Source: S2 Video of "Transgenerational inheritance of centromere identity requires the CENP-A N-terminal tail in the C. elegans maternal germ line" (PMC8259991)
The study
The authors work on the nematode Caenorhabditis elegans, whose chromosomes are holocentric (centromeres run along their whole length). They delete the first 99 amino acids of the N-terminal tail of the centromeric histone CENP-A (called HCP-3 in worms; the deletion is "Δ-tail") and examine centromeres in the germ line and in embryos over successive generations.

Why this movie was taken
It follows KNL-2, a centromere protein, in a living one-cell embryo during its first division. The mother was homozygous for Δ-tail (an "F2" embryo); a companion movie shows an embryo from a heterozygous mother. One greyscale panel shows KNL-2 tagged with GFP; DNA and microtubules are not labelled. The methods describe spinning-disk imaging of dissected embryos at 20°C, 63× objective, with 10 sections 1 µm apart every 10 s. It is not stated whether this file is a projection or a single plane. The first and last frames show no clock or scale bar, and some frames are repeated, so frame number is not a reliable clock.

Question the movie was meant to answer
Where is KNL-2 in this embryo, and how does its distribution change over the first division?

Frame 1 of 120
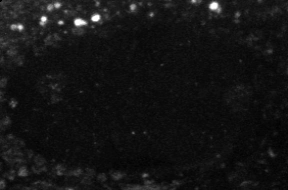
This is a one-cell worm embryo that appears to be at the pronuclear stage, before its first mitosis. Egg and sperm each supply six chromosomes in a separate pronucleus; normally these condense, the pronuclei meet, and one spindle segregates both sets. In other studies KNL-2 helps load CENP-A and, with it, supports kinetochore assembly. Because worm centromeres are holocentric, normal KNL-2 coats the length of condensed chromosomes and looks like two lines on a metaphase plate, one per poleward face.

Here the mother could supply only CENP-A lacking its N-terminal tail, so the movie tests whether KNL-2 still finds the chromosomes. The companion embryo, whose mother carried one normal copy, is the natural comparison.

GFP::KNL-2 is now faint in two roughly round patches near opposite ends of the dark, oval cell, most likely the pronuclei. One contains short flecks that may be KNL-2 on condensing chromatin; the other is more diffuse, through lower content, earlier condensation or focal depth. Without a DNA marker, neither chromosomal binding nor parental origin can be assigned. The far brighter blobs lie outside the embryo, probably autofluorescent maternal tissue or debris, so they say nothing about its centromeres.

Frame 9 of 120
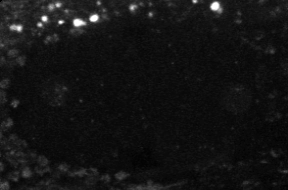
The two pronuclei are still at opposite ends of the cell and have not begun a clear migration toward each other. The fleckier one sits slightly closer to the cell centre than before, but the shift is small enough to be drift or a change in the part in focus. The embryo therefore still appears to be in prophase or just before it, when pronuclei import protein and chromatin starts to condense.

GFP::KNL-2 stays weakly concentrated in both, so import and nuclear retention probably do not require the CENP-A tail. In the fleckier pronucleus the flecks keep rearranging and never join into threads, as expected if KNL-2 sits on loose chromatin that moves through focus, though unbound clusters would look similar. The other pronucleus now reads as a smoother, rounder disc, suggesting mostly soluble KNL-2. This early diffuse signal is not yet evidence of a centromere defect; the informative test comes once chromosomes have condensed.

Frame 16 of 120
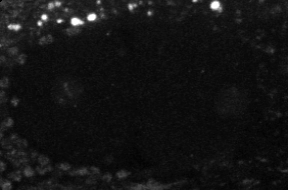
The two pronuclei have started to approach each other, and chromatin in the fleckier one is probably condensing. This pronucleus has moved steadily toward the cell centre, while the other has come inward by a smaller amount. The bright material outside the embryo does not share this inward motion, so the earlier shift was probably the start of migration rather than drift. In other worm embryos dynein and microtubules draw the pronuclei together, with the egg pronucleus travelling farther; the fleckier one may be maternal, but this is still a guess.

Its GFP::KNL-2 flecks have gathered into a short, bent streak that persists, with a separate spot or two nearby, so my remark that they never join no longer holds. The streak could be KNL-2 along part of a condensing chromosome, or clusters lined up by chance in focus. Both pronuclei also look slightly larger, consistent with continued import, and the other remains a smooth haze. Whether KNL-2 stays on chromosomes remains untested.

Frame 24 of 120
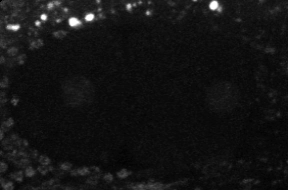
The pronuclei keep approaching each other, but KNL-2 in the formerly fleckier one loses its visible structure. Its streak breaks into weak spots, then fades into a nearly even haze like that of the other pronucleus. The nuclear haze persists, so KNL-2 is still retained inside, and most of the detectable protein now looks soluble or too finely dispersed to resolve.

If chromatin were condensing with KNL-2 bound along it, threads should sharpen, so my reading of the streak as condensation has lost support. KNL-2 may be leaving chromatin, or may never have been stably bound, as a centromere defect would predict. Chromatin moving out of focus, or rising soluble protein masking it, would look similar.

Both pronuclei moved inward by about the same amount, which weakens my guess that the fleckier one is maternal. Dynein and microtubules probably drive this migration, so it says little about centromeres.

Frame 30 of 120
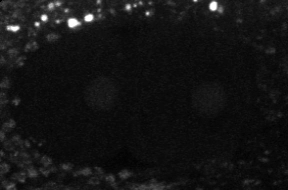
Microtubule motors, probably dynein, are now drawing the pronuclei together faster, closing roughly a quarter of the gap between them. The formerly fleckier pronucleus covers about twice the distance of its partner. The egg pronucleus usually travels farther, so my guess that this one is maternal regains some support; where they meet, normally in the posterior half, will be a better test.

GFP::KNL-2 remains a faint, even haze filling each pronucleus, with no streak or spot that lasts. Its sharp drop to the dark cytoplasm implies that both nuclear envelopes still confine it. As chromosomes condense during migration in normal embryos, KNL-2 becomes visible along them. Its continued absence in threads, now in both pronuclei, makes focus alone a weaker explanation and fits poor chromosomal binding. However, chromatin is unlabelled, so it may not yet be condensed enough, and soluble KNL-2 could still mask a weak bound fraction. Envelope breakdown should release that soluble pool and separate these possibilities.

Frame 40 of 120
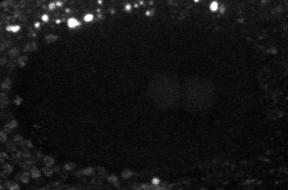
The pronuclei finish migrating and now meet. The formerly fleckier one does most of the travelling, rushing across the cell and then slowing as it nears its partner, which moves only slightly. They abut well off-centre, toward the partner's end. In other worm embryos, dynein accelerates the egg pronucleus along sperm-centrosome microtubules to a posterior meeting, so the faster one is probably maternal and its partner's end posterior. A dark notch in the mid-cell margin also disappears, probably the pseudocleavage furrow relaxing, as it normally does around this stage.

KNL-2 remains an even haze in two distinct discs that are about as bright as before, so both envelopes still hold it. In the companion embryo from a heterozygous mother, KNL-2 stands out as bright threads in both pronuclei by the time they meet. Their absence here strengthens the case for poor chromosomal binding, although weak bound signal could still hide in the haze. Migration to this point evidently does not require visible KNL-2 threads.

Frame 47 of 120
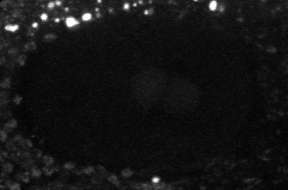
The joined pronuclei are now being centred. They move as a unit away from the partner's end, at a fairly steady pace, and cover roughly half the remaining distance to mid-cell. The line joining them also tilts slightly, which may be the start of the rotation that normally aligns the centrosomes with the long axis. In other worm embryos dynein pulls the pronuclei and their centrosomes from a posterior meeting site toward the centre. This direction therefore supports the partner's end being posterior and the faster pronucleus being maternal.

KNL-2 still forms two separate discs without threads or spots. The partner's disc dims slightly, but the total signal of the pair falls by only about 3%, so both envelopes still confine KNL-2, and the partner has probably shifted a little out of focus. No bound fraction emerges from the haze, which again fits poor chromosomal binding. Centration, like migration, evidently proceeds without visible KNL-2 threads.

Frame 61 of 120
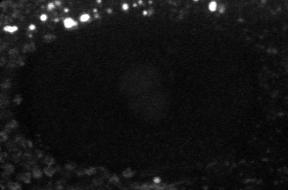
The pronuclear pair nearly finishes centring and rotates to set up the spindle axis. Its inward travel slows as it comes close to mid-cell, but the line joining the pronuclei keeps turning, by about 50°, from nearly along the cell's long axis to mostly across it. The earlier tilt was therefore the start of true rotation. Centrosomes, unlabelled here, normally sit on either side of the pronuclear junction, so this turn would bring them toward the long axis, probably through dynein pulling on their microtubules.

KNL-2 remains a weak haze in two lobes whose shared border has become less distinct, perhaps because the pronuclei press together or overlap in depth. The total signal of the pair is unchanged, so the envelopes still retain KNL-2. No threads appear even this late in prophase, which further supports poor chromosomal binding, though the soluble pool could still mask a small bound fraction. One brief bright spot outside the pronuclei is probably a detector event, not KNL-2.

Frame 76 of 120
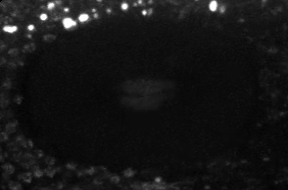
The embryo is now passing from prophase into mitosis, and forces along its long axis are probably reshaping the pronuclear pair. Rotation finishes first, leaving the pronuclei side by side across the cell. Both then flatten against each other, sharpening the dark seam between them, and finally the pair stretches along the long axis. One lobe draws out farther, toward the probable posterior pole. The centrosomes, if they sit at the ends of the seam as usual, are probably moving apart and pulling the nuclei or a forming spindle with them.

KNL-2 fills both stretched lobes without bright threads, and its total signal rises by about 30%, perhaps through late import or because both pronuclei now lie in focus. These lobes are not the normal paired lines of a metaphase plate, which would lie across the spindle axis; this seam runs along it, and could be the apposed membranes or chromatin that excludes KNL-2. In a companion embryo of the same kind, the kinetochore protein ROD-1 takes the same stretched two-lobed form, so this shape probably follows the nuclear space rather than KNL-2 binding. Worm envelopes open partially at first, and soluble proteins can linger around the spindle, so the retained haze does not show that they are intact. Poor chromosomal binding now looks more likely.

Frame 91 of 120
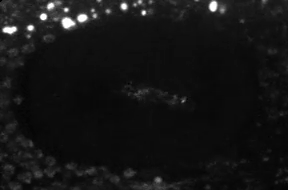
The embryo is now in mitosis, and its envelopes have probably opened: the KNL-2 haze thins and the two lobes collapse into one speckled band about half as wide and slightly longer. Spots appear first near the pole toward which the longer lobe was stretching, then along the whole band. This corrects my earlier view that no discrete fraction was present; the haze was probably masking it, or KNL-2 clustered only now.

The band runs along the cell's long axis, whereas in the embryo from a heterozygous mother KNL-2 forms a compact plate across it. In other worm embryos lacking CENP-A or KNL-2, kinetochores fail to assemble and chromosomes fail to segregate (PMC8714079). A companion embryo of the present kind, with labelled histone and centrosomes, fits that failure: its spindle poles move apart without the usual metaphase pause, and its chromatin is drawn into a similar lengthwise band. The spots here are therefore probably patchy KNL-2 on misaligned chromatin, although clusters on the spindle are not excluded. In similar embryos HCP-4 (CENP-C) and ROD-1 fade with the haze and leave no such spots, so some KNL-2 may persist where the rest of the kinetochore is missing.

Finally, the band swings from one tilt to the opposite, probably because cortical pulling on microtubules rocks the spindle.

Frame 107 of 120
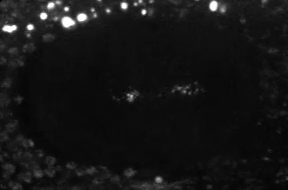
The embryo now pulls its KNL-2 material into two groups toward opposite spindle poles, probably a disordered anaphase. The rest of the haze clears into lasting spots while the middle of the band thins. A gap opens, crossed at first by a faint trail that nearly disappears. The distance between the group centres grows by about half, to nearly a quarter of the cell length, and the band becomes about a third longer, so the material really moves apart as well as clearing from the middle.

Normal anaphase shows two compact KNL-2 bars across the spindle, as in the embryo from a heterozygous mother. Here the probable anterior group is a clump with scattered spots ahead of it and the other is drawn out along the axis, suggesting lagging or misaligned chromatin. In the companion embryo with labelled histone, chromatin likewise splits into two uneven masses joined by a thin bridge, so the spots probably mark missegregating chromatin; they could still be unsegregated parental sets. Dark zones beyond each end, probably the asters, suggest that the groups stay well short of the poles.

The axis swings back and forth several times, first by roughly 30° and then by about 10°, as normal anaphase spindles rock under cortical dynein. Spots that persist and move together also soften my poor-binding reading: some KNL-2 may remain chromosome-bound, but patchily. No clear cleavage furrow is visible yet.

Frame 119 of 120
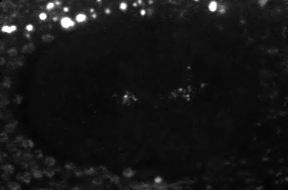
The embryo is probably leaving mitosis and beginning to furrow. A small dark notch forms and deepens in the cell margin midway between the two KNL-2 groups, with a fainter one opposite. It resembles the earlier pseudocleavage notch, but now lies where a cleavage furrow should start; ingression is still slight. The companion embryo with labelled histone also starts to furrow around its badly separated chromatin, so a working centromere is evidently not needed to begin this step.

The groups separate by only about another 8%. Sets in the embryo from a heterozygous mother slow similarly at this stage, so this does not by itself argue against anaphase, nor does it exclude unsegregated parental sets. Total KNL-2 in the groups drops by about a quarter. The compact clump keeps its size but opens into a rough ring, while its partner spreads across the spindle axis and one spot drifts sideways away from it, perhaps a stray chromatin fragment or a KNL-2 cluster carried along microtubules. The last faint trail between the groups disappears. KNL-2 also dims and opens into loose rings in the heterozygous-mother embryo, so some of this is probably ordinary decondensation, with bleaching possible.

No nuclear haze returns, so nuclear reassembly is not shown, and division is not completed. Across this mitosis, KNL-2 never forms the normal paired lines. It enters the pronuclei but ends as scattered spots, probably reflecting failed centromere organisation; binding to chromosomes is likely but not shown without a DNA marker in this cell.

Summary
CENP-A and KNL-2 normally mark worm chromosomes along their whole length, so that kinetochores can attach them to the spindle. In this embryo KNL-2 enters both pronuclei but does not form the expected chromosomal lines. Timing is given by frame, because repeated frames make elapsed time uncertain. At frames 1-16 the pronuclei lie near opposite ends, and one holds transient flecks and a short streak. By frame 24 both contain an even haze. They meet at about frame 40, probably drawn by dynein, then centre and rotate through frame 61, with the total KNL-2 signal steady. By frame 76 the haze is about 30% stronger and the paired nuclei stretch along the cell axis, with KNL-2 still diffuse in both lobes. The haze then thins, probably as the envelopes open, and a speckled, lengthwise band appears by frame 91. It rocks and separates into two groups by frame 107, their distance growing by about half. These loosen and dim by frame 119, while a small notch, probably a starting cleavage furrow, forms midway between them. No nuclear reassembly is seen. Nuclear import, migration, rotation, rocking and the start of furrowing therefore proceed while centromere organisation appears to fail.

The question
The movie largely answers it. KNL-2 is mainly a diffuse nuclear pool from frame 24 through frame 76, apart from early flecks in one pronucleus. As the haze clears (frames 76-91), KNL-2 appears as spots in a lengthwise band, then as two irregular groups (frames 91-119). I saw neither threads along condensed chromosomes nor paired lines on a metaphase plate. In the companion embryo from a heterozygous mother, KNL-2 forms threads in both pronuclei before they meet, then a compact plate and two clean bars, so the difference follows the mother's genotype, within one embryo of each kind. Whether the late spots lie on chromosomes is not settled, since DNA is unlabelled here. A similar embryo with labelled histone shows chromatin in the same lengthwise band and split, which makes it likely. Completion of division is not shown.

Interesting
1. KNL-2 spots become visible only as the nuclear haze clears. They could be residual, patchy centromeres previously masked, or clusters formed in mitosis. In similar embryos HCP-4 (CENP-C) and ROD-1 fade without leaving spots, so KNL-2 may persist where it cannot build a kinetochore. The timing is fairly secure; the cause is not. Imaging DNA, CENP-A and KNL-2 together in full z-stacks would separate these.

2. The final groups differ: one is compact, the other scattered and spreading. They may be unsegregated parental chromosome sets, perhaps with unequal residual CENP-A, rather than anaphase sisters. Confidence is low; unequal focus or lagging chromatin could explain it. Differently labelled egg and sperm chromatin, and reciprocal crosses, would test it.

3. The KNL-2 axis rocks with swings that shrink late, and a furrow probably starts, despite the absence of a normal plate. Cortical pulling and furrowing may follow the cell-cycle clock without waiting for chromosome alignment. The rocking is clear, the furrow fairly likely, and this explanation moderately likely. Labelled tubulin and centrosomes, with partial GPR-1/2 depletion to reduce pulling, would test the pulling; a membrane marker would confirm the furrow and a cyclin B reporter would time both.

